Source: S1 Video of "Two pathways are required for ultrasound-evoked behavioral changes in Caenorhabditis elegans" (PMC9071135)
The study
The authors give short ultrasound pulses to freely moving young adult C. elegans on agar plates, film their behavior, and test the roles of two mechanosensitive channel proteins, TRP-4 and MEC-4, using mutants and transgenic animals.

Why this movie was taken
It is an example recording of a wild-type animal in the basic assay. The worm is on 2% agar inside a hole (about 1 to 1.5 cm) in a filter paper soaked in copper sulfate, used as a barrier. A 2.25 MHz focused transducer in a water bath below the plate gives a single 10 ms pulse at 1.5 s (about frame 15). An on-screen ultrasound label is kept up longer than the real pulse so it can be seen. Greyscale, oblique white light, 4x objective, no fluorescent marker. The stage is moved by joystick to position the worm, so the whole background can shift. 10 frames per second, 10 s in total. Scale bar 1 mm. The pressure used, and whether microbubbles were on the agar, are not stated for this movie.

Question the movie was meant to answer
How does the worm move before and after the ultrasound pulse, and does its movement change?

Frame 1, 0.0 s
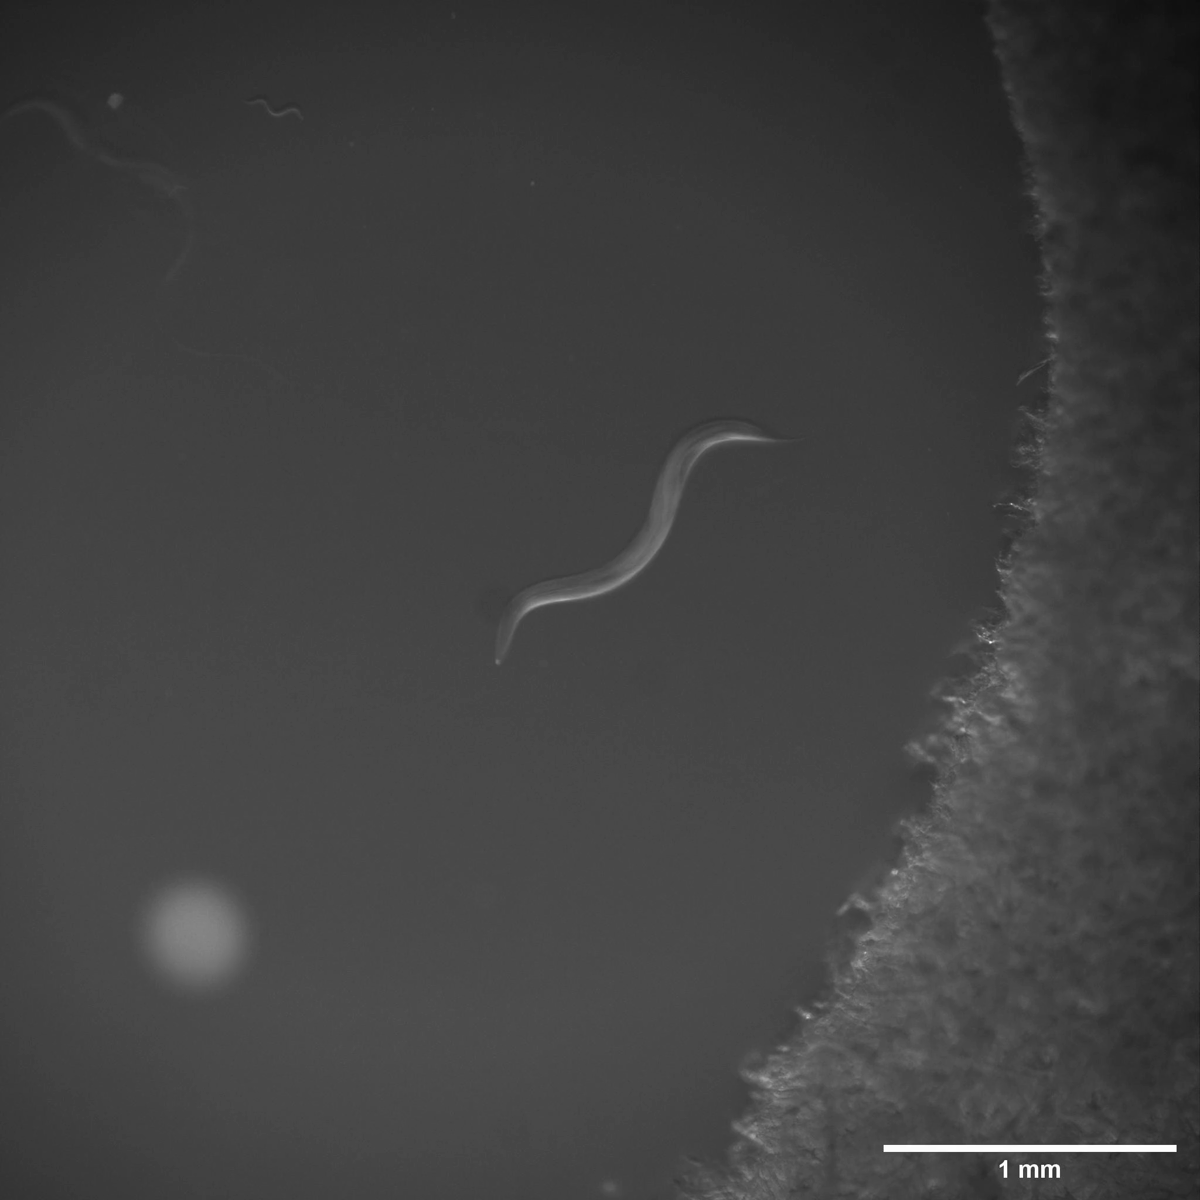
The subject is a young adult *C. elegans* lying on its side on agar, about 1.4 mm long including its fine tail. It crawls by passing dorsoventral bends along its body: excitatory motor neurons contract the muscle on one side while inhibitory GABA neurons relax the opposite side, and the cuticle and pressurised body turn those bends into thrust against the agar. From other work, the AVB and PVC command interneurons favour forward crawling, while AVA, AVD and AVE favour reversal. Touch neurons feed into this choice: MEC-4 is part of the gentle-touch channel in cells such as ALM, AVM and PLM, and TRP-4 is a pore-forming channel in CEP, ADE and PDE, among other neurons. The experiment asks whether a 10 ms ultrasound pulse can engage this mechanosensory system and change the motor program.

Before the pulse, the worm holds a smooth, S-shaped crawling posture. The blunter end is probably the head, pointing away from the copper-soaked paper, and the finely drawn-out end nearest the paper is the tail. The posture fits ordinary crawling, but one frame cannot give direction or speed. The animal is clear of the paper, so contact with the repellent is not driving it now. The faint sinuous trace farther away is probably a crawling track, and the small wavy form near it may be a larva.

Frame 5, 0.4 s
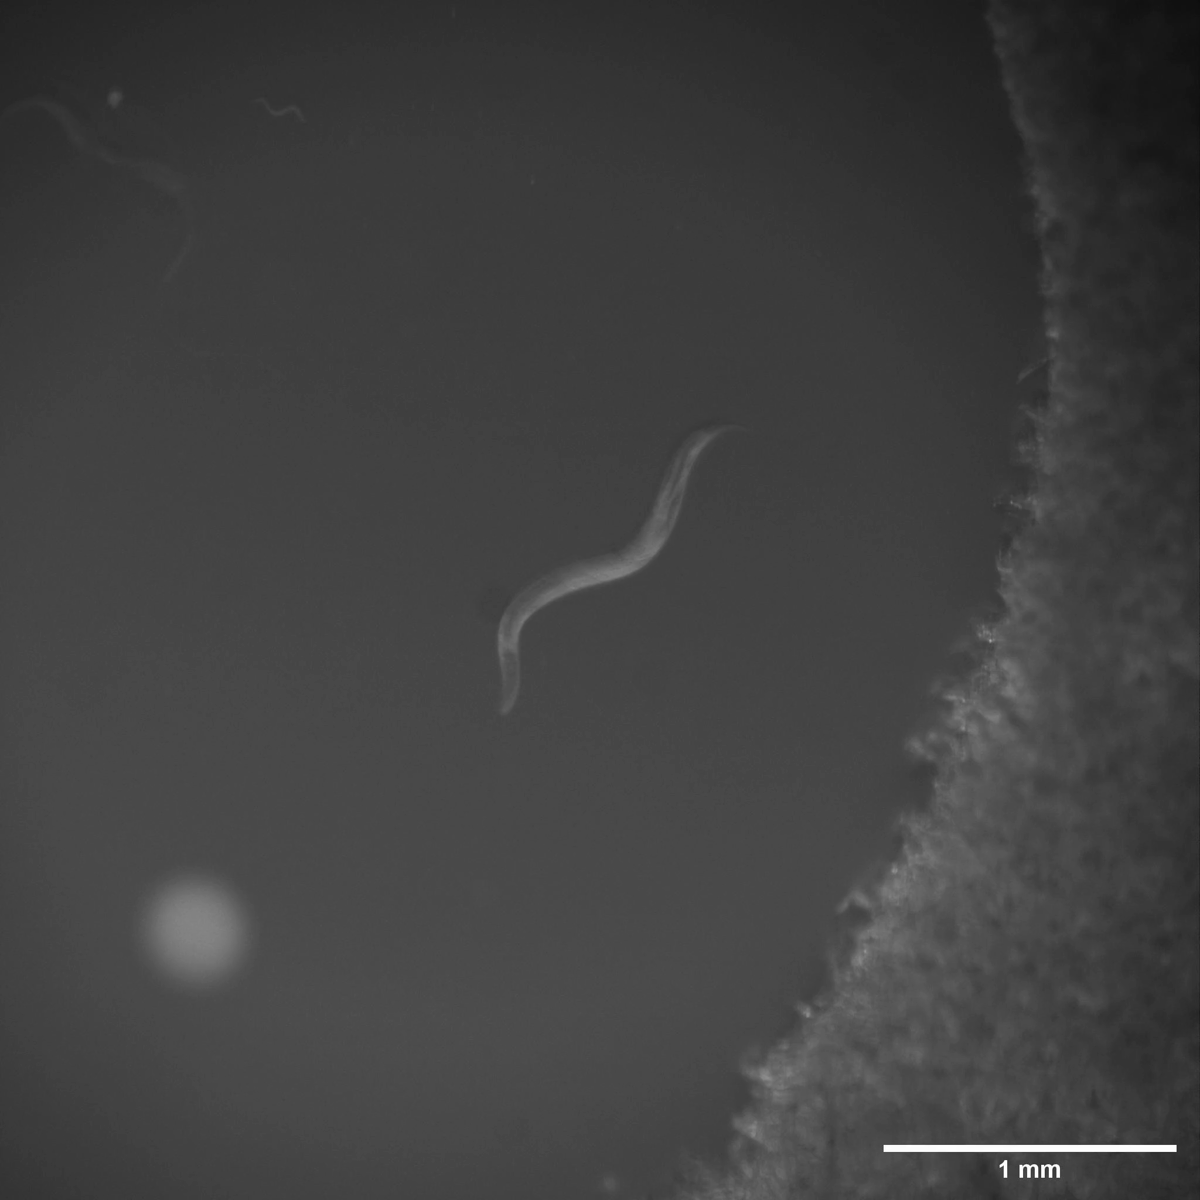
The worm is crawling forward, and this is its baseline before the pulse. The blunt end leads and the thin tail follows, which supports the earlier head-tail assignment. Both ends advance about 0.18 mm along the body's path while the paper stays put, so the worm itself is moving, at roughly 0.4 mm/s. That is brisk for an adult.

The body bends stay almost fixed on the agar as the worm slides through them, so each bend passes backward along the body from head to tail. This is the signature of forward undulation with little slip. The head first swings toward the paper side, and by 0.4 s its tip is curving back the other way, starting the next half-wave. In other work, B-type motor neurons carry such bends rearward, with each segment's bending triggered by proprioception from the segment ahead. AVB drive is probably dominant here, with the reversal circuit quiet, though neural activity is not visible.

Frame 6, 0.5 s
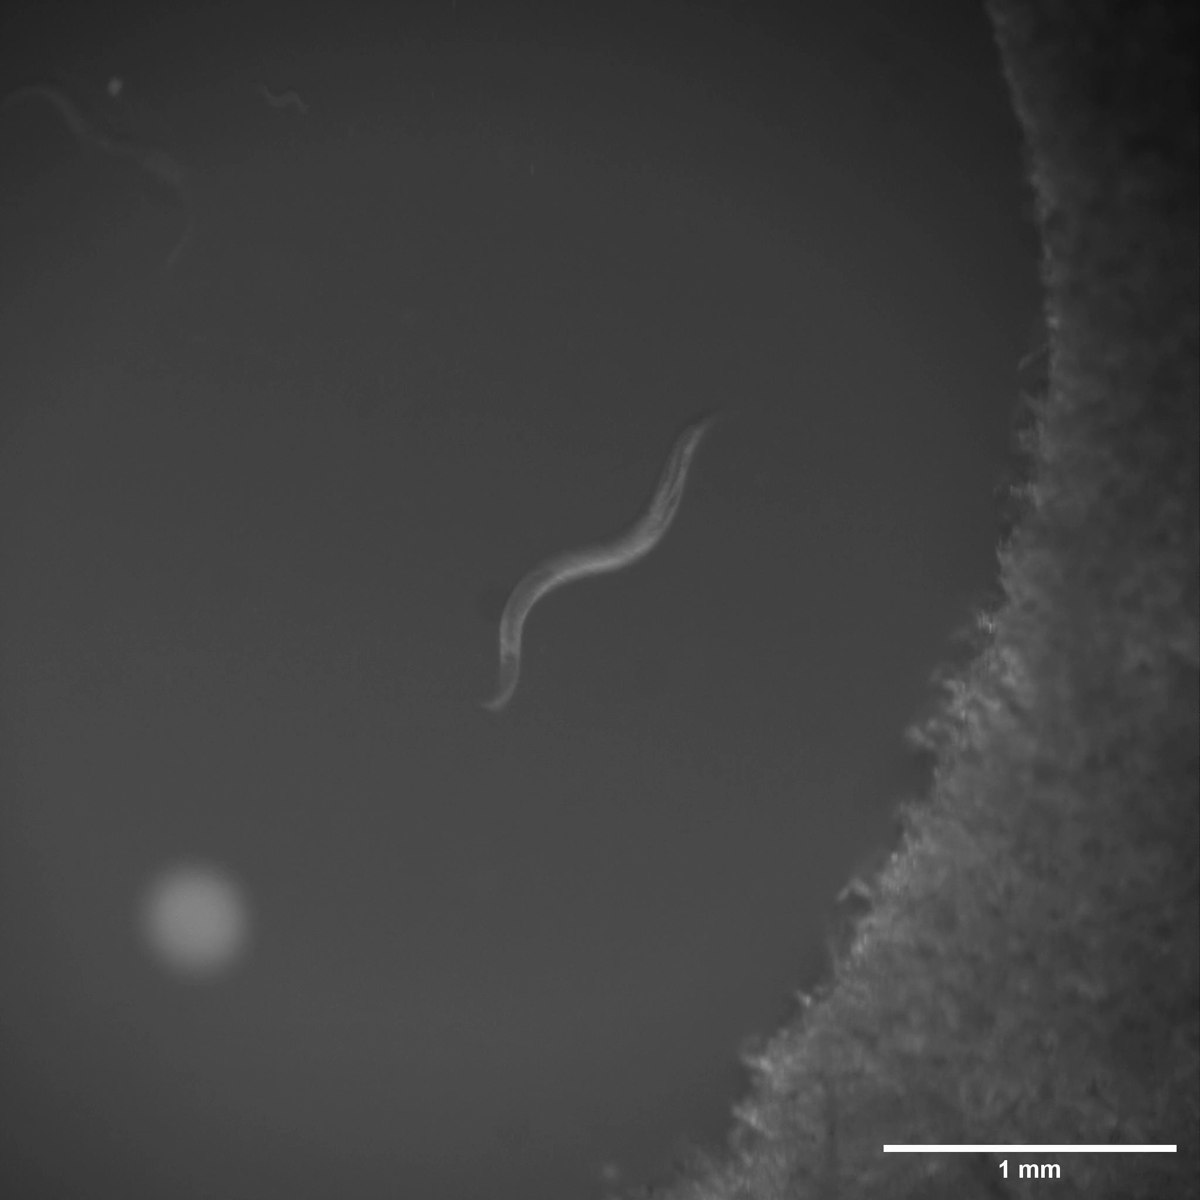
The worm is still crawling forward, and its head has just begun the next half-wave. The head tip, which was only starting to curve back at 0.4 s, now hooks clearly away from the paper, while the tail draws along the path the body has already taken. The paper and other landmarks shift together by about 0.04 mm, so the stage moved. With that removed, the main body bends stay nearly fixed on the agar and the worm threads through them as before.

The head tip bends much faster than the trunk changes shape. In other work, head motor neurons such as SMD and RMD drive the dorsoventral head swings, and B-type neurons pass the bend rearward. Muscle on the inner side of the new hook is probably contracting while the opposite side relaxes. This bend comes a full second before the pulse, so head swings like this belong to the baseline and would not alone show a response to ultrasound.

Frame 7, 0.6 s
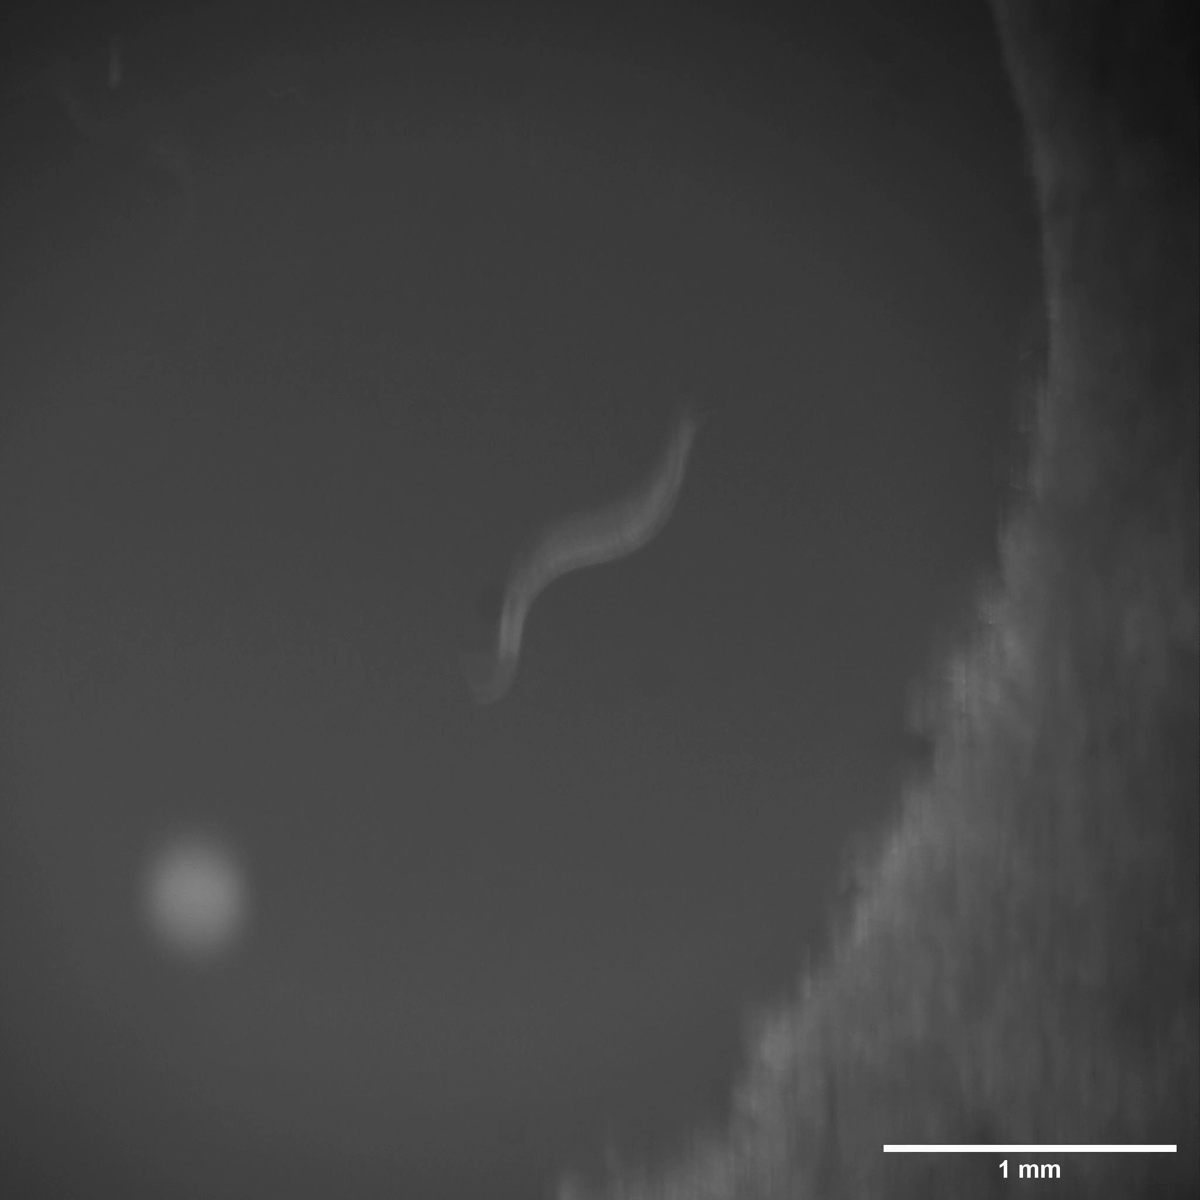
The worm probably keeps crawling forward with the same motor program. The stage moves during this exposure, smearing the paper and worm along the same axis, so the apparent thickening of the mid-body is not muscle contraction or a change in body volume. Allowing for a landmark shift of roughly 0.08 mm, the head still appears to advance and the tail to follow along the body's path, but the smear makes a precise speed unreliable.

The S-shaped trunk persists, and the head remains hooked away from the paper, so the half-wave begun earlier has not been abandoned. Whether the hook has deepened cannot be judged, because its tip is blurred. The simplest reading is that forward drive continues while the head bend is held or still developing. The stage movement could itself give a weak mechanical stimulus, but the worm shows no clear pause or reversal, with the pulse still 0.9 s away.

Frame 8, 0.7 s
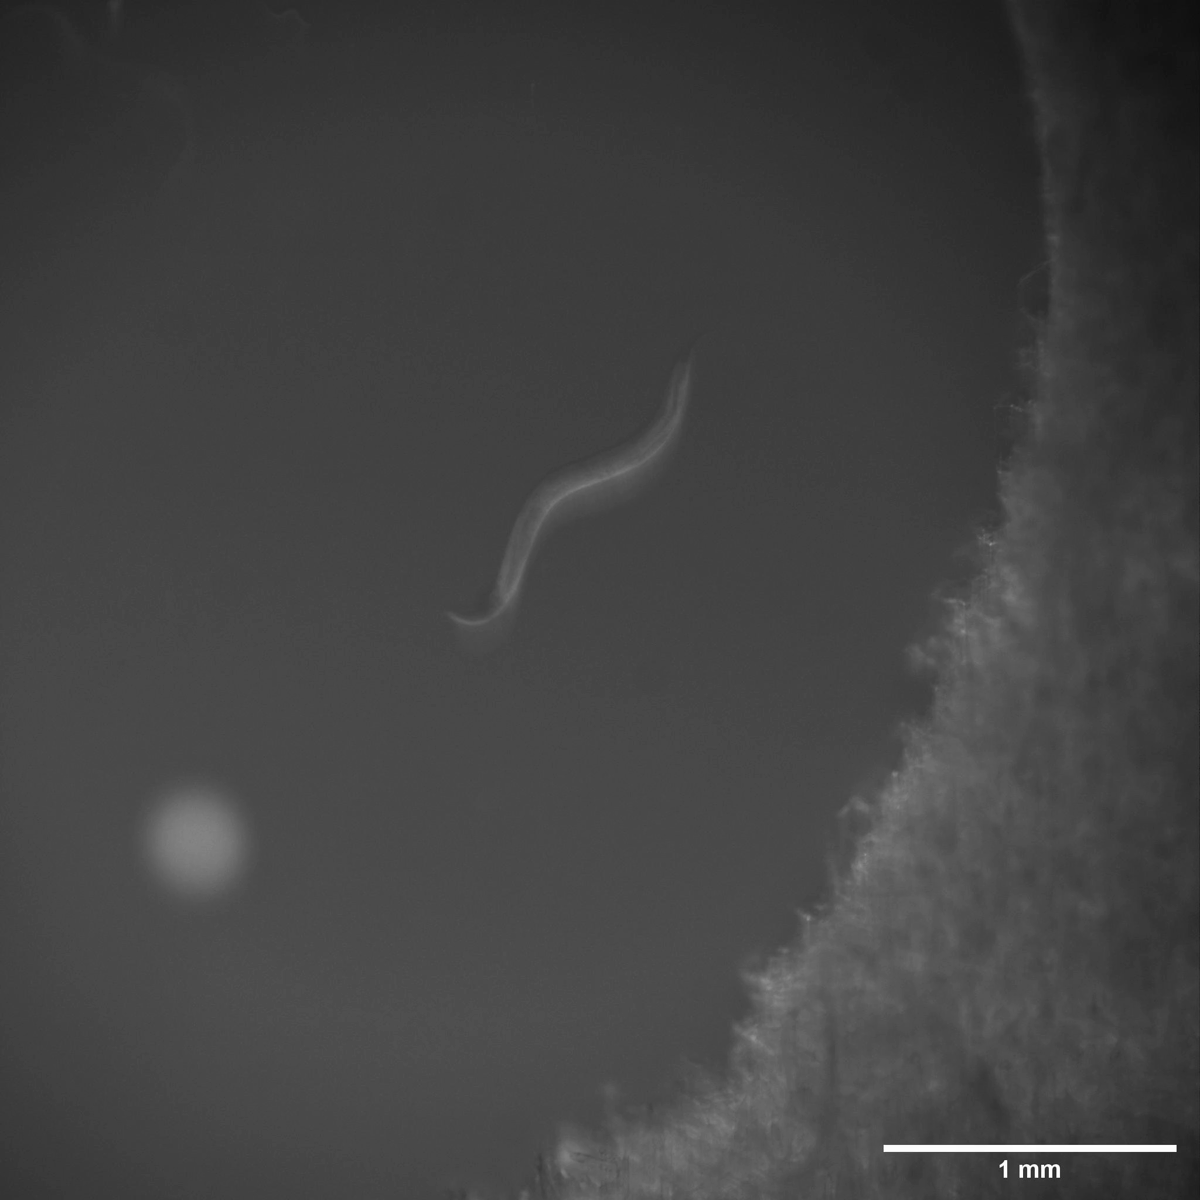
The worm keeps crawling forward while its head carries the bend begun around 0.4 s through into a clear hook away from the paper. After removing the shared stage shift, the trunk has slid forward along its own path by about 0.09 mm since 0.5 s, roughly 0.4 mm/s, so neither forward drive nor speed has changed visibly despite the plate being moved. The head tip itself moves mainly sideways, as expected while muscle on the inside of the hook probably continues to contract. With the mid-body sharp again and narrow, its thickening at 0.6 s is confirmed as blur.

The leading end now looks thin, but oblique light is picking out only one edge of the bent head. At 0.4-0.5 s the same end was broad and translucent back to a bright internal boundary, probably the junction of pharynx and intestine, and the opposite end tapered to a hair. Head and tail are therefore as first assigned, and the bends enter at the head and travel tailward.

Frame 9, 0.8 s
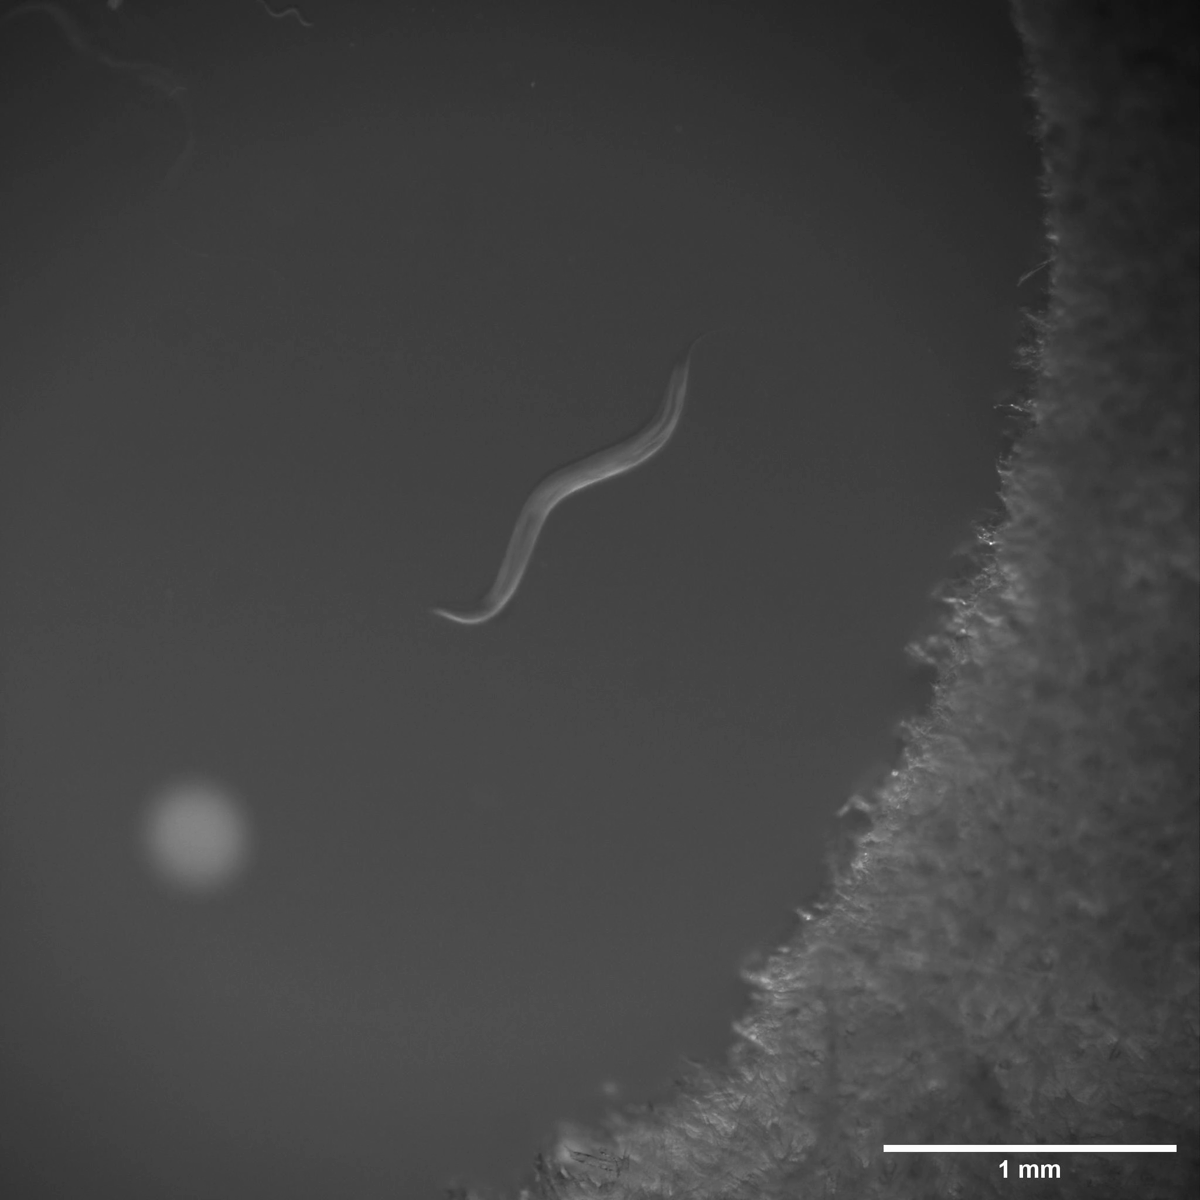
The worm continues to crawl forward, with its head extending along the hook it began around 0.4 s. The paper is now almost stationary, so the roughly 0.05 mm advance of the head tip is mostly the worm's own movement. The trunk advances rather less, about 0.03 mm, because the tip also gains distance by opening outward. The trunk bends stay nearly fixed on the agar, as expected if the body is threading through them.

The trailing end finishes in a hair-thin point, while the head is thicker than it appeared at 0.7 s, so part of that whip-like look was smear. Continued AVB and B-type forward drive with an ongoing head bend would explain this, with no pause or reversal visible 0.7 s before the pulse.

